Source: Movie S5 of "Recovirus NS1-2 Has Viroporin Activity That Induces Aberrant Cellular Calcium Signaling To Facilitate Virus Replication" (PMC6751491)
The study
The authors use live-cell calcium imaging to ask whether caliciviruses affect calcium in the cells they infect, and whether a viral nonstructural protein plays a part. Most of the work uses Tulane virus, a rhesus enteric calicivirus, in monkey kidney cells.

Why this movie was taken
It extends the question to a norovirus. BV2 cells (a mouse microglial line) express the calcium sensor GCaMP6s (green, brighter when cytosolic calcium rises). Left panel: mock inoculated. Right panel: inoculated with murine norovirus MNV-1, strain CW1, at 5 infectious units per cell (MOI 5). The inoculum was removed after 1 h. Widefield epifluorescence, 20x objective, 37°C. The methods give 1 or 2 images per minute, from about 2 h until about 18 to 24 h after infection, for such runs; the exact interval and time span of this movie are not stated and no clock is printed. There is no separate marker for infected cells. Scale bar 50 µm.

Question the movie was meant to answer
How does the calcium signal in BV2 cells given MNV-1 compare with that in mock-inoculated cells over time?

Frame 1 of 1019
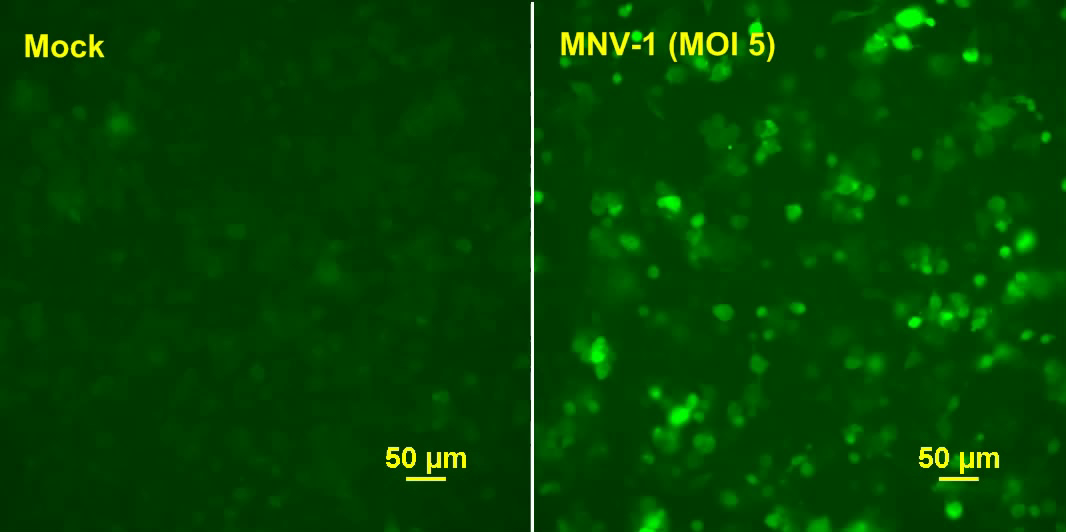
BV2 cells are mouse microglia-derived, macrophage-like cells that normally hold cytosolic calcium near 100 nM: pumps push it out of the cell and into the endoplasmic reticulum, and brief release or entry makes short signals. GCaMP6s brightens when it binds that calcium. Murine norovirus is known to enter such cells through CD300lf and to replicate its RNA on remodelled cytoplasmic membranes. At MOI 5 nearly every susceptible cell should receive virus, so the experiment asks whether replication disturbs calcium handling, as a viral protein that makes membranes leaky could do.

The two cultures already differ. The mock cells sit at a low, fairly even signal, barely above background, as expected for resting cells. The MNV-1 culture holds many bright cells, single and clustered, among dim neighbours; many are compact and rounded, a few spread or elongated.

That brightness could mean raised calcium, but one frame cannot show it. If filming began near 2 h, it would be early for much viral protein to have accumulated. Uneven sensor expression, cell density, or rounding that thickens the light path and reflects stress could also contribute. Each culture's change from its own starting level will therefore be more informative than this initial gap.

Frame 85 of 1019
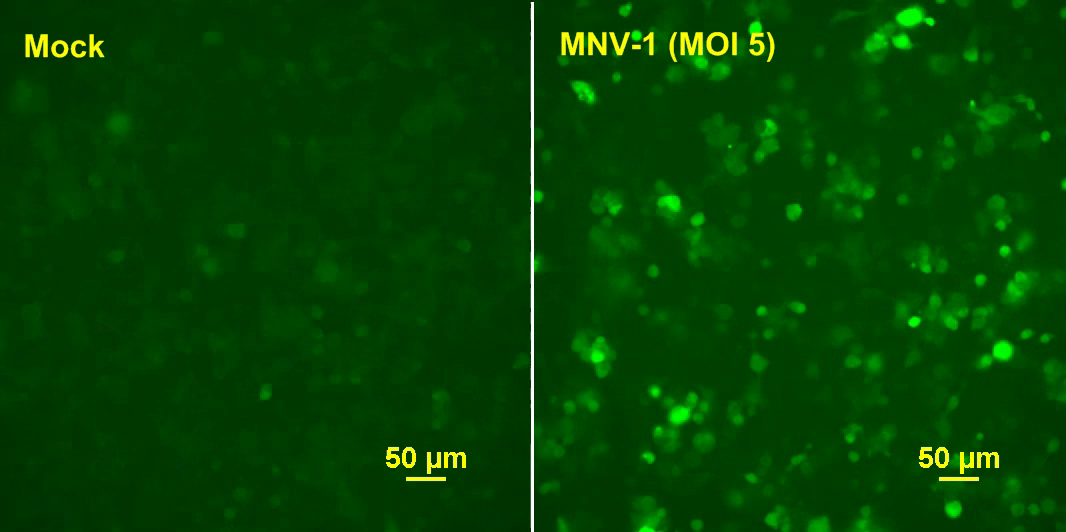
Individual MNV-1-inoculated cells are raising cytosolic calcium and restoring it, while the population shows no general rise. A large, spread cell flares around frame 11 and is back at its starting level by about frame 69. Its decay looks slow partly because both panels repeat one image from about frame 23 to 47, so clearance is quicker than the frame count suggests. A cell in a nearby cluster flares around frame 57 and recovers. By now a patchy cell and a compact, round one have newly lit up; the round one could be in overload, dividing or newly settled. One bright, steady cell near the right edge has faded almost from view, through falling calcium, detachment or loss of sensor.

Release from the endoplasmic reticulum, perhaps sustained by entry across the plasma membrane, probably drives the flares. Viral leakage is possible, but so are spontaneous or ATP-evoked signals, since BV2 cells are known to oscillate without virus [PMC5083710].

Mock cells do the same at lower brightness: a small round one spikes around frames 13 and 61, each time for only a few frames. Scaled to their own dim baselines, mock rises are as common as inoculated ones. Most bright MNV-1 cells keep a steady signal, so sensor content or thickness probably explains much of the initial gap.

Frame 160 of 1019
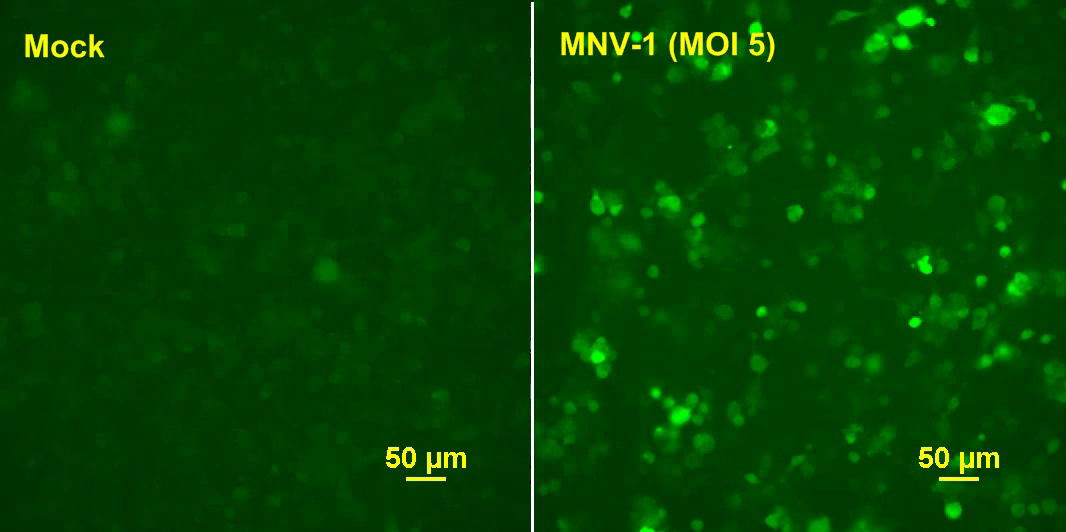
MNV-1-inoculated cells are firing discrete calcium signals one after another, still without a culture-wide rise. The patchy cell goes dim, lights again around frame 123 and goes dim, so it can recover and refire. The large, spread cell with a process brightens, eases and brightens again. In the clusters, single cells flare at different times: one is soon back down, another near the right edge stays high around frame 137 before falling, and a third is bright now. Their neighbours mostly stay unchanged, which argues against a spreading wave or a shared stimulus.

Repeated release from refilled endoplasmic reticulum, probably supported by calcium entry, would fit. Virus could promote it, but macrophage-like cells also signal spontaneously.

The compact, round cell stays bright for about 30 frames and then drops to a faint profile. Calcium recovery would make permanent overload unlikely, though rupture with sensor loss could look the same.

Mock cells are cycling too. The small round mock cell fires around frames 141 and 151 and a second one around frames 85 and 143, from a baseline so dim that the rises are easy to miss. Relative to each cell's own baseline, mock signals are no rarer than inoculated ones; what differs is brightness, and some inoculated signals last longer.

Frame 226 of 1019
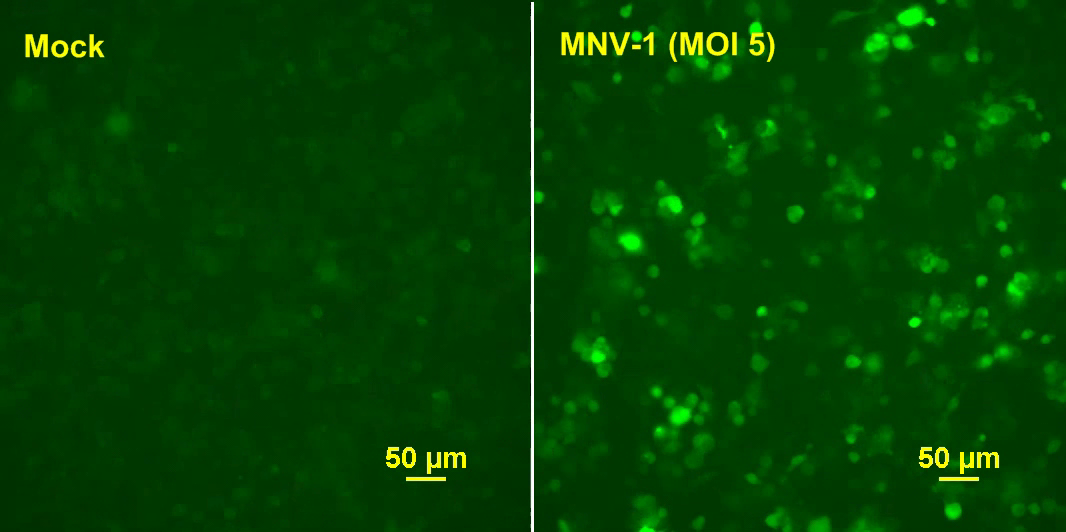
MNV-1-inoculated cells keep firing separate calcium signals of differing length, and most can still clear them. The large, spread cell with a process settles to a lower signal, while a cell in a left-hand cluster eases, lights again, then falls. One of its neighbours climbs midway and remains high, which would fit entry across the plasma membrane or leaky stores outlasting clearance.

A very bright cell has appeared among dim ones around frame 217, within about two frames, and a thin, irregular cell has also lit up. The bright cell is not a new arrival: the same place flickered several times before, with short flares around frames 199 and 209. It therefore already carried ample sensor and its dimness reflected low calcium; the new signal has so far lasted longer than its earlier ones. Whether this is a prolonged signal or lasting overload depends on its recovery.

Mock cells signal as well: the small round one spikes around frames 177, 205 and 215, and several others light and dim. Signalling is therefore not unique to inoculated cells. It looks weaker in mock because the cells are dim, yet it is about as frequent once each cell is compared with its own baseline. Neither culture shows a general rise.

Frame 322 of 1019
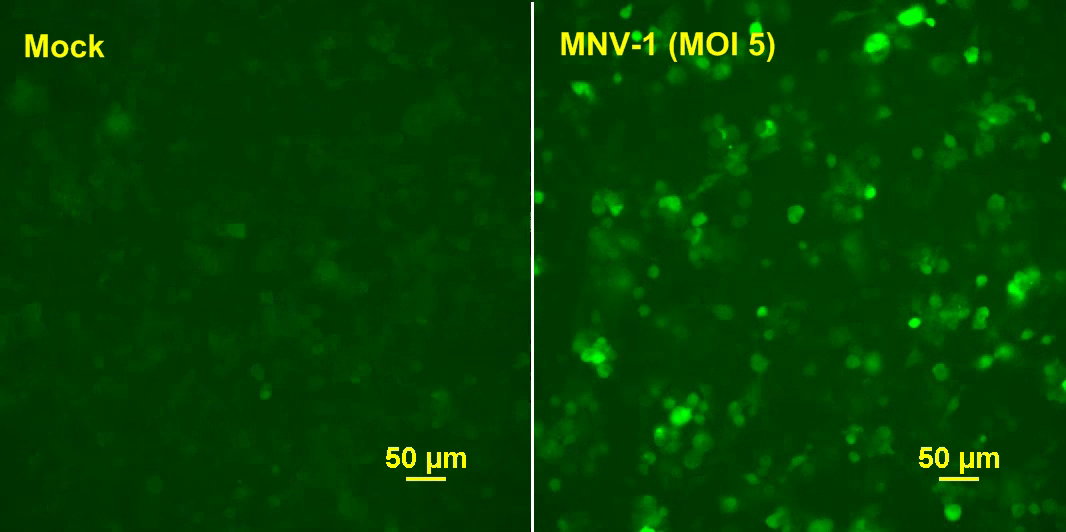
MNV-1-inoculated cells are still firing separate calcium signals, and most clear them. The very bright cell holds high until about frame 240 and then dims over about 50 frames to a low profile, which favours slow calcium recovery over lasting overload. The compact, round cell near the right edge, which had dropped to a faint profile, fires again around frame 297; its membrane and sensor therefore survived the first burst.

Other bright cells behave differently. Two steady, compact cells above the right-edge cluster and one toward the left fade smoothly, by steps lasting roughly 60 to 170 frames, and have not returned. They showed no calcium spikes first, so gradual sensor loss through a failing membrane, or detachment, is likelier than clearance of a signal; death is not reported directly.

Other signals are briefer and uncoordinated: a cell beside the brightest lower cluster lights in one sampled view and two partners in a left-hand cluster flare well apart. The cluster at the right edge brightens around frame 285 and stays partly raised, as expected if entry keeps pace with clearance.

Mock cells also keep firing, the small round one about every 12 to 18 frames between frames 239 and 323. A viral cause for the inoculated cells' spikes is not shown.

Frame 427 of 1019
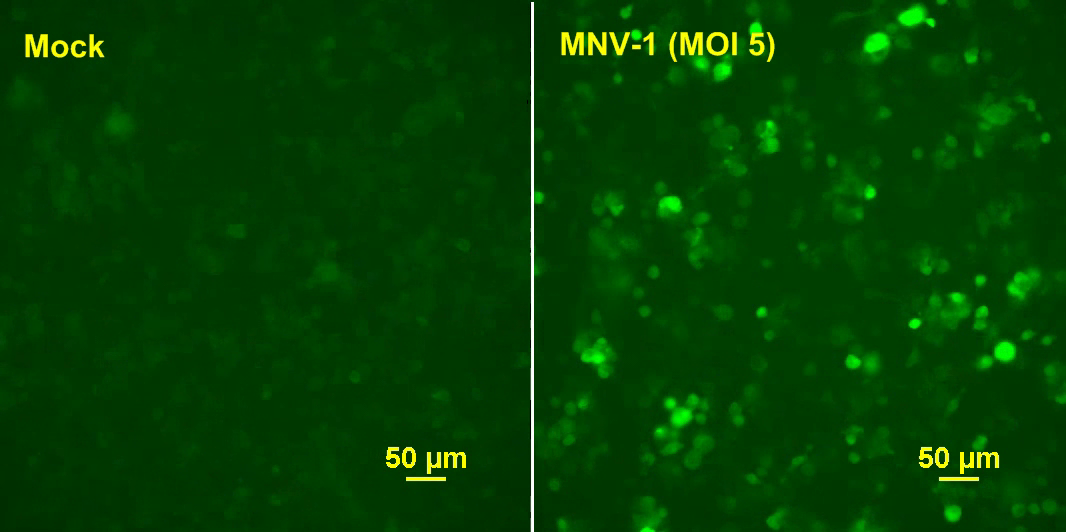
MNV-1-inoculated cells are showing clear repeat firing. The round cell near the right edge flares around frame 345, recovers, and fires again to a very bright level now, with weaker bumps between. This is the same cell that lit up near frame 85, so it has cleared every earlier load. The cell that was very bright around frame 217 also flares briefly near frame 380, which confirms that its dimming was calcium recovery. A cell below and to the left of the round one and one in an upper cluster light, dim and relight. Such cycles mean calcium is cleared between signals, probably by pumps that refill the endoplasmic reticulum, with entry from outside sustaining the supply. The elongated and patchy cells have both recovered, whereas part of a right-hand cluster stays raised.

A compact pair behaves differently, dropping from a steady signal to near background between about frames 340 and 420, without spikes and without return. About five other steady bright cells lose their signal in this interval. Sensor leaking from dying cells is likely, since norovirus is known to kill macrophages, but detachment could look alike.

Mock cells cycle as well, dimly: the small round one fires about six times. Neither culture rises as a whole.

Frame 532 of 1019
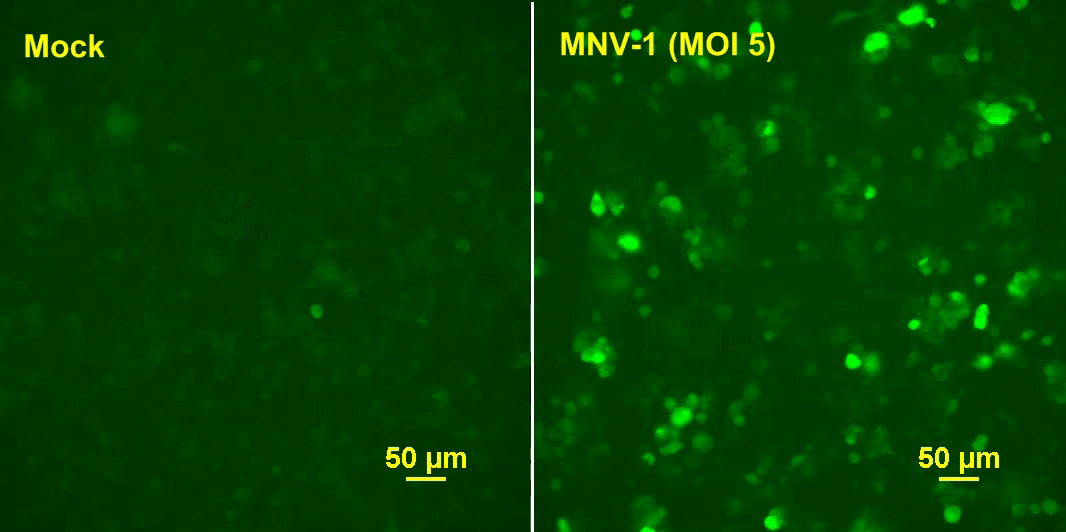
MNV-1-inoculated cells keep cycling calcium up and down. The very bright round cell near the right edge is low again within about 20 frames, so its large load was cleared, not retained. The large, spread cell at upper right flares around frame 485, eases and flares more strongly now, while a left-hand cluster cell fires, recovers and refires. This fits stores that release, refill and release again, probably supported by calcium entry.

Two touching cells beside the right-hand cluster are bright together, but by different routes. The upper one has been climbing since about frame 300 and steps up further from about frame 505; the lower one switches on within a few frames near frame 521. A local trigger could have added to both, yet the upper cell's slow climb suggests sustained influx, leak or rounding of its own. About ten cells switch on within some six frames around now, a coincidence that independent firing at these rates would sometimes produce.

Several steady bright cells, including one of the left-hand group, fade for good in this interval, unlike the cycling ones.

The small round mock cell fires again now, as it has done every few tens of frames since the start. Mock quiet is therefore apparent rather than real: its cells cycle from a dimmer baseline.

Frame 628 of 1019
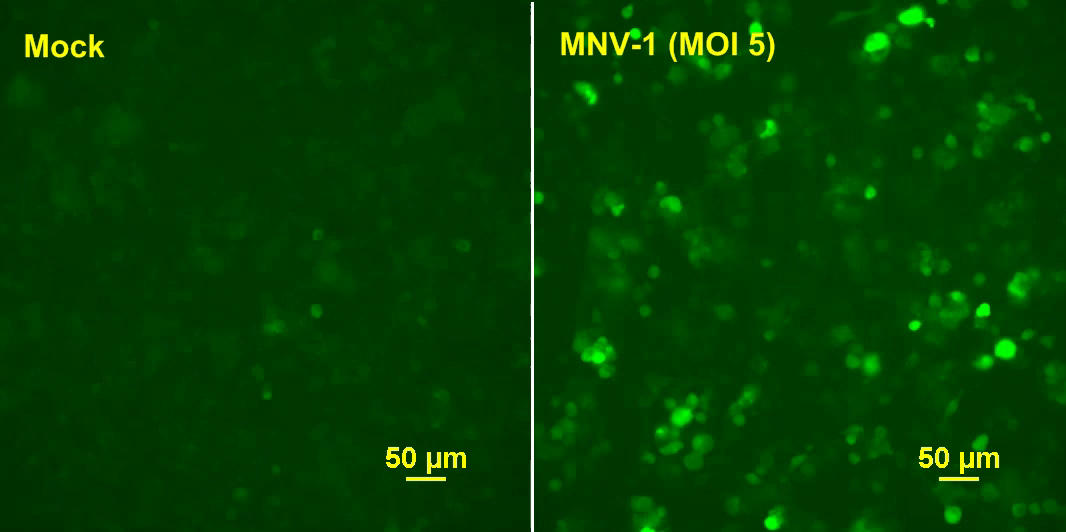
MNV-1-inoculated cells clear one set of calcium signals, then fire others, while the culture's average signal drifts slowly down. The large, spread cell at upper right, a cell in the left-hand group and a round cell lower down all ease and settle low within a few tens of frames. Of the two touching cells that were bright together, the lower falls by about frame 560 while the upper, which had been climbing for over 200 frames, stays high. Each clears calcium by its own balance of pumps and influx, and the upper cell is now a lasting elevation rather than a flare.

Later signals are scattered: a cell above the right-hand cluster flares briefly, and an upper-left patchy cell lights near frame 590, dims and is rising again. The round cell near the right edge is intensely bright once more; it has recovered from at least four such bursts, so another sudden release or entry is likelier than terminal overload.

Meanwhile two or three more steady bright cells fade to near background without spiking, probably by losing sensor.

The small round mock cell fires around frames 559, 591, 601 and 613. Uninoculated BV2 cells clearly cycle too, so nothing here yet separates viral signalling from the cells' own.

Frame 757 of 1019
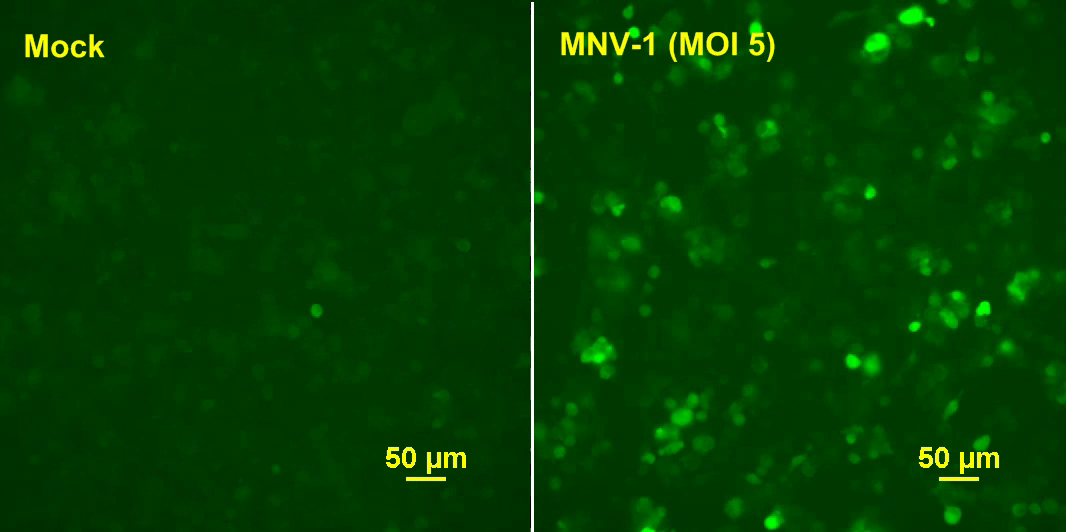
MNV-1-inoculated cells keep releasing and clearing calcium in separate bouts, and even the largest load is not retained. The intensely bright round cell near the right edge falls sharply within about 20 frames, rises modestly near frame 695, then settles low, as expected if its pumps still work. The lower of the two touching cells beside the right-hand cluster fires around frames 643 and 739, recovering each time. Its partner stays bright throughout; because that cell was dim before about frame 300, its plateau reflects sustained high calcium or rounding rather than simply a large sensor content.

An upper-cluster cell fires twice, near frames 671 and 691, whereas one in the lower cluster lights in a single view. A compact cell lower down has just brightened.

The clearest lasting change is loss. About six steady bright cells, two of them near the right edge, drop toward background over roughly 30 to 125 frames and do not recover, and the brightest cell of the lower cluster has begun to fade. Membrane failure with sensor leakage would fit, though calcium recovery or detachment cannot be excluded for each.

Mock cells go on cycling: the small round one fires about eight times here. The inoculated signals are brighter and some last longer, but are not more frequent.

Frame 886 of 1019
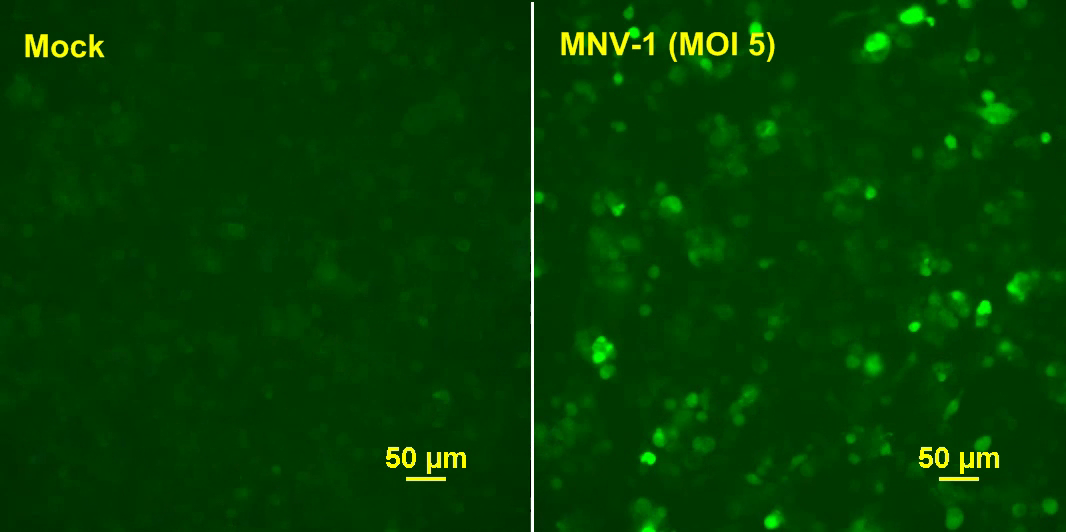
MNV-1-inoculated cells still release and clear calcium in separate bouts, but steady bright cells are being lost. The brightest cell of the lower cluster, constant for some 700 frames, falls to near its surroundings by about frame 860. That smooth, spike-free decline suggests sensor leaking from a dying cell more than calcium clearance.

Other cells cycle normally. A compact cell below the right-hand cluster drops low within about 20 frames while its touching partner holds steady. The round cell near the right edge flares around frame 817 and recovers, and a cell under the lower cluster fires near frames 781 and 885. By contrast, a small cell beside the large, spread one brightens between about frames 745 and 785 and stays bright, through lasting calcium elevation, rounding or arrival; the spread cell keeps flickering independently, so no shared trigger is needed.

If filming kept to the stated rate, this is roughly 9 to 17 h after infection. In infected macrophages at the same dose, viability falls from about 9 h [PMC11398682], so death is plausible here. About two thirds of the early bright cells keep their sensor, so rupture is not yet general.

The small round mock cell fires around frames 807, 819, 839 and 873; mock signalling has not stopped.

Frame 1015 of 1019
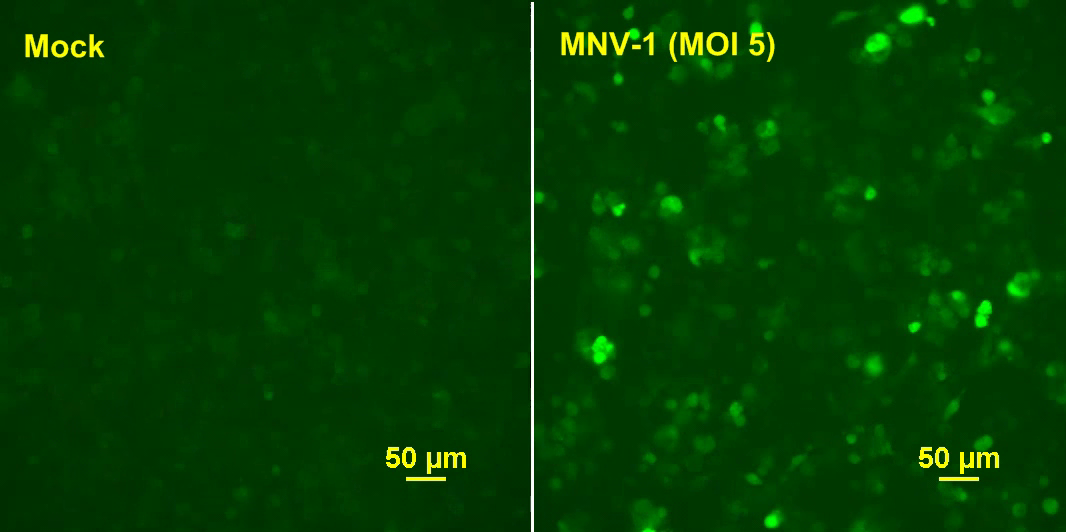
MNV-1-inoculated cells are still releasing and clearing calcium in discrete bouts near the end of the run. The round cell under the lower cluster recovers within about 20 frames, fires again about 92 frames later and once more only 18 frames after that. Its earlier gaps ran from about 80 to 180 frames, so it has no fixed refilling time. The left-hand cluster stays bright, with high sensor content, stacking or continuing influx all possible. An upper-left cell stays raised across two views, then eases. The compact cell below the right-hand cluster spikes near frame 971 while its partner holds steady.

One cell changes behaviour. The lower of the two touching cells beside the right-hand cluster, which until now recovered after every burst, rises near frame 941 and, apart from one brief dip around frame 970, stays high. Influx or store leak now seems to outrun its clearance, so it resembles its long-elevated neighbour. The large, spread cell eases, brightens and eases while the small cell above it stays constantly bright.

The small round mock cell still fires, around frames 889, 927, 941, 961 and 991. Inoculation therefore goes with brighter and sometimes longer signals in this movie, but not with more frequent ones; unequal sensor brightness prevents a clean comparison of amplitude.

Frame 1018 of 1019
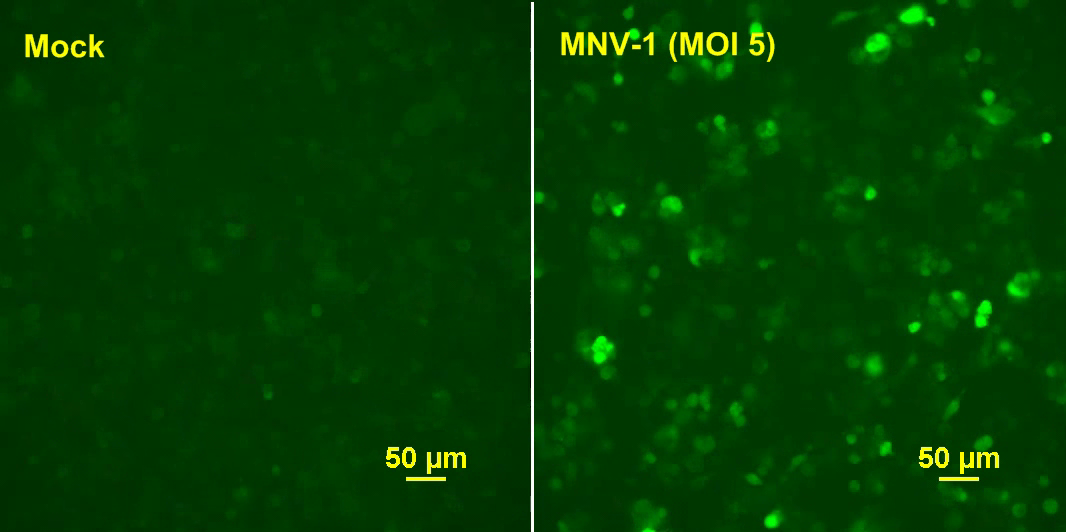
An MNV-1-inoculated cell switches from low to high calcium within two frames, about one to two minutes at the stated rate. It lies at the edge of a faint, patchy group toward the lower right. It had fired about a dozen frames earlier and fully recovered, so this is another cycle rather than a first collapse. Most neighbours do not change, including a steadily bright round cell. Such an abrupt, local rise fits sudden release from the endoplasmic reticulum or opening of plasma-membrane channels better than slow sensor build-up. The movie ends before this cell's latest recovery can be judged.

The small round mock cell is climbing again over the same frames, though more gently and from a dimmer level. To the end, then, both cultures signal through sporadic events in single cells, with no final collective surge. The inoculated culture differs in its brighter signals, a few cells that stay raised, and the many early bright cells now faded away. Viral effects could contribute to these differences, but without an infection marker the firing, raised or faded cells cannot be shown to be the infected ones.

